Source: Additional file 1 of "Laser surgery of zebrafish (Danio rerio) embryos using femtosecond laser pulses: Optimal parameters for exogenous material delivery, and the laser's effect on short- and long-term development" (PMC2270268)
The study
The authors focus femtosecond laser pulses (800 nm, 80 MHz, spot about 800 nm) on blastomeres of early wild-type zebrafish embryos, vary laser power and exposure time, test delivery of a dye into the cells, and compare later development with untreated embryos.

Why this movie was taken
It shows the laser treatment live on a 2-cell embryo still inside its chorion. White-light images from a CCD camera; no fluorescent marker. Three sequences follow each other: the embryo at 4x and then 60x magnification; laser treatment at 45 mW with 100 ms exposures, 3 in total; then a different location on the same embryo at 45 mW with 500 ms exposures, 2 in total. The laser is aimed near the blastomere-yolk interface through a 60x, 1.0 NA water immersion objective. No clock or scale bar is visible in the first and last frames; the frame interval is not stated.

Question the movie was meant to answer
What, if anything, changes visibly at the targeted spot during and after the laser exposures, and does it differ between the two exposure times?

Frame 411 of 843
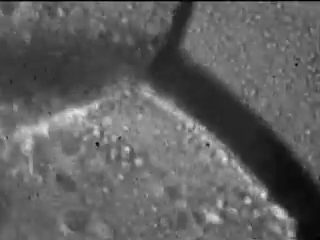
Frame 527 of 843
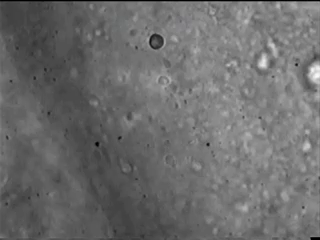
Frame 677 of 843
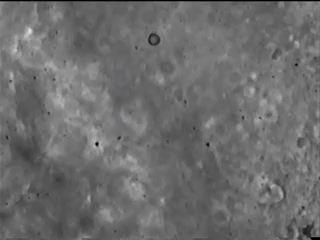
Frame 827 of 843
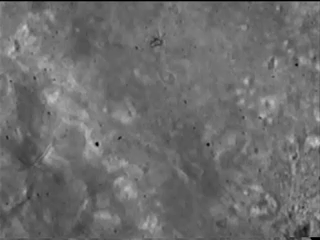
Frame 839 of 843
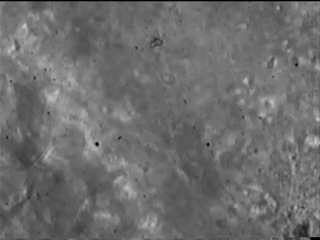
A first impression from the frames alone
A second hit at the same spot makes a larger bubble, suggesting the cytoplasm is sensitised. Seen, using the notes' relative widths: at the first site about 1, then 1.5 and 1.5; at the second about 2, then 2.4. Exposure setting is presumably constant within a site. Known: residual gas nuclei or altered material can make later bubble formation easier. Inference: the first hit may leave nuclei or absorbing, coagulated material too small to see, so nominally equal doses are not equal for the cell. The third bubble at the first site is no larger than the second, suggesting an early plateau.

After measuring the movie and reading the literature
Repeat laser hits: larger bubbles, cause unproven
In one two-cell zebrafish embryo, all three repeat laser hits made bubbles bigger than the first hit at the same spot (two spots, one gain large and one small), but a third hit added nothing over the second and the cause was not tested.

What could not be tested comes first. The claim needs measured energy per exposure, and fresh and re-hit spots compared at random in many embryos. Neither exists here. The one available test, whether bubble size follows visible residue, came out against a simple version.

A focused laser was fired three times at one spot in a two-cell zebrafish embryo (100 ms each) and twice at another (500 ms each). Each of the five firings made a gas bubble that shrank away. Fitted peak diameters were 12.2, 18.3 and 17.5 pixels, then 25.1 and 29.3; a threshold measure broadly agrees. So 3 of 3 repeat hits beat the first hit at their spot, but only 1 of 3 clearly beat the hit just before it. The gain was 1.5-fold at one spot and 1.17-fold at the other, falling to 1.06 once the last bubble rounded up. The first bubble was already shrinking when first seen; extrapolating back one frame gives about 13-14 pixels, which makes a missed peak unlikely without excluding it. The first spot hardly moved.

Altered material left by the first hit is a reasonable explanation. A scar was visible before hits 3 and 5, and hit 5 gave near-saturated light and ragged debris that hit 4, on fresh cytoplasm, did not. That light occurred in 1 of 5 hits and 1 of 3 repeats, and could be scattered laser light rather than emission. Several results go the other way. Almost no residue was measurable before hit 2, where the gain was largest; a much stronger scar before hit 3 brought no gain; the residue before hit 5 exceeded the highest control only 1.3-fold. Hit 5 also grew for longer than hit 4, so effective exposures may have differed. With two first/second pairs, chance alone makes the second larger in both one time in four.

The effect is of a known kind. Sequential pulses enlarge gas bubbles in medium, and absorbing carbon particles are proposed to make lasting bubbles in repeatedly irradiated tissue. The source paper measures bubbles after single exposures only, but argues that a first exposure eases later pore formation. Its Figure 7a, captioned a single exposure, looks by eye like the second bubble; no exact frame was matched. Its other movie shows only a larva.

Verdict: the order of sizes is partly confirmed in one embryo; sensitisation of cytoplasm, surviving gas and unequal dose are not separated.

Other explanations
1. Hit-to-hit variation in delivered dose or coupling (power, galvanometer gating, fine focus, local composition): about 0.45. For: n = 5; growth lasts longer in hit 5 than in hit 4, so effective exposures may differ; energy not recorded; local shifts at site 2. Against: both sites change in the same direction, but with two pairs chance gives that one time in four for 'second larger' (half the time for either shared direction).
2. Missed first peak through sampling: about 0.08. For: every second frame only; hit 1 already shrinking when first seen; Fig 7a shows a larger bubble captioned as a single exposure, which would fit if it were an undecoded hit 1 frame. Against: back-extrapolation to at most 13.7 px; Fig 7a background matches after-hit-2 frames.
3. Drift or refocus: part of rival 1. Lateral drift at most 0.7 px at site 1; axial change not measured.
4. Surviving gas nuclei specifically: about 0.1, within the best explanation. Nothing gas-like is resolved before hit 2. Protein-coated gas bubbles can last tens of seconds (PMC9643501), so it is possible but not shown.

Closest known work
Nearest: PMC9643501 (opened, passages): sequential femtosecond pulses at 1 kHz in culture media gave larger gas bubbles; multiple-pulse effects are not a simple sum. Same: later exposure, larger bubble. Differs: bubble still present, milliseconds apart, medium not cytoplasm.
PMC4208781 (opened, passages): repeated multiphoton scanning of brain tissue; cumulative damage, new fluorescence, late long-lived bubbles attributed to carbon particles. Differs: scanning, no bubble size per exposure.
PMC4263672 (opened, passages): a second pulse into an existing cavity has reduced effect; goes the other way, microseconds apart.
PMC4128758 (opened, passages): cumulative damage in fly embryos; broadband luminescence at optical breakdown.
PMC3218030 (opened, passages): femtosecond photoporation of vertebrate embryos; no comparison of successive hits in the passages read.
PMC165089 and PMC545833 were not in the open collection.
Left as new: only per-hit bubble sizes at re-hit spots, after the earlier bubble has vanished, in one zebrafish embryo.

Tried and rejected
Missed peak as the whole cause of the hit 1-to-2 gap: unlikely, not excluded. Lateral drift at site 1: at most 0.7 px. Compression keyframes: whole-frame jumps at 527, 601, 677, 751 and 827, not at hit onsets. Splice between hits: the only large jump is at 617, between the sites. Size following visible scar: not supported, hits 2 and 3 go against it. Slower dissolution explaining longer life: slopes alike for hits 2-5. Reading the hit 5 light as luminescence: withdrawn to 'bright light', since scattered laser light was not excluded. Absolute seconds not given: frame rate unknown.

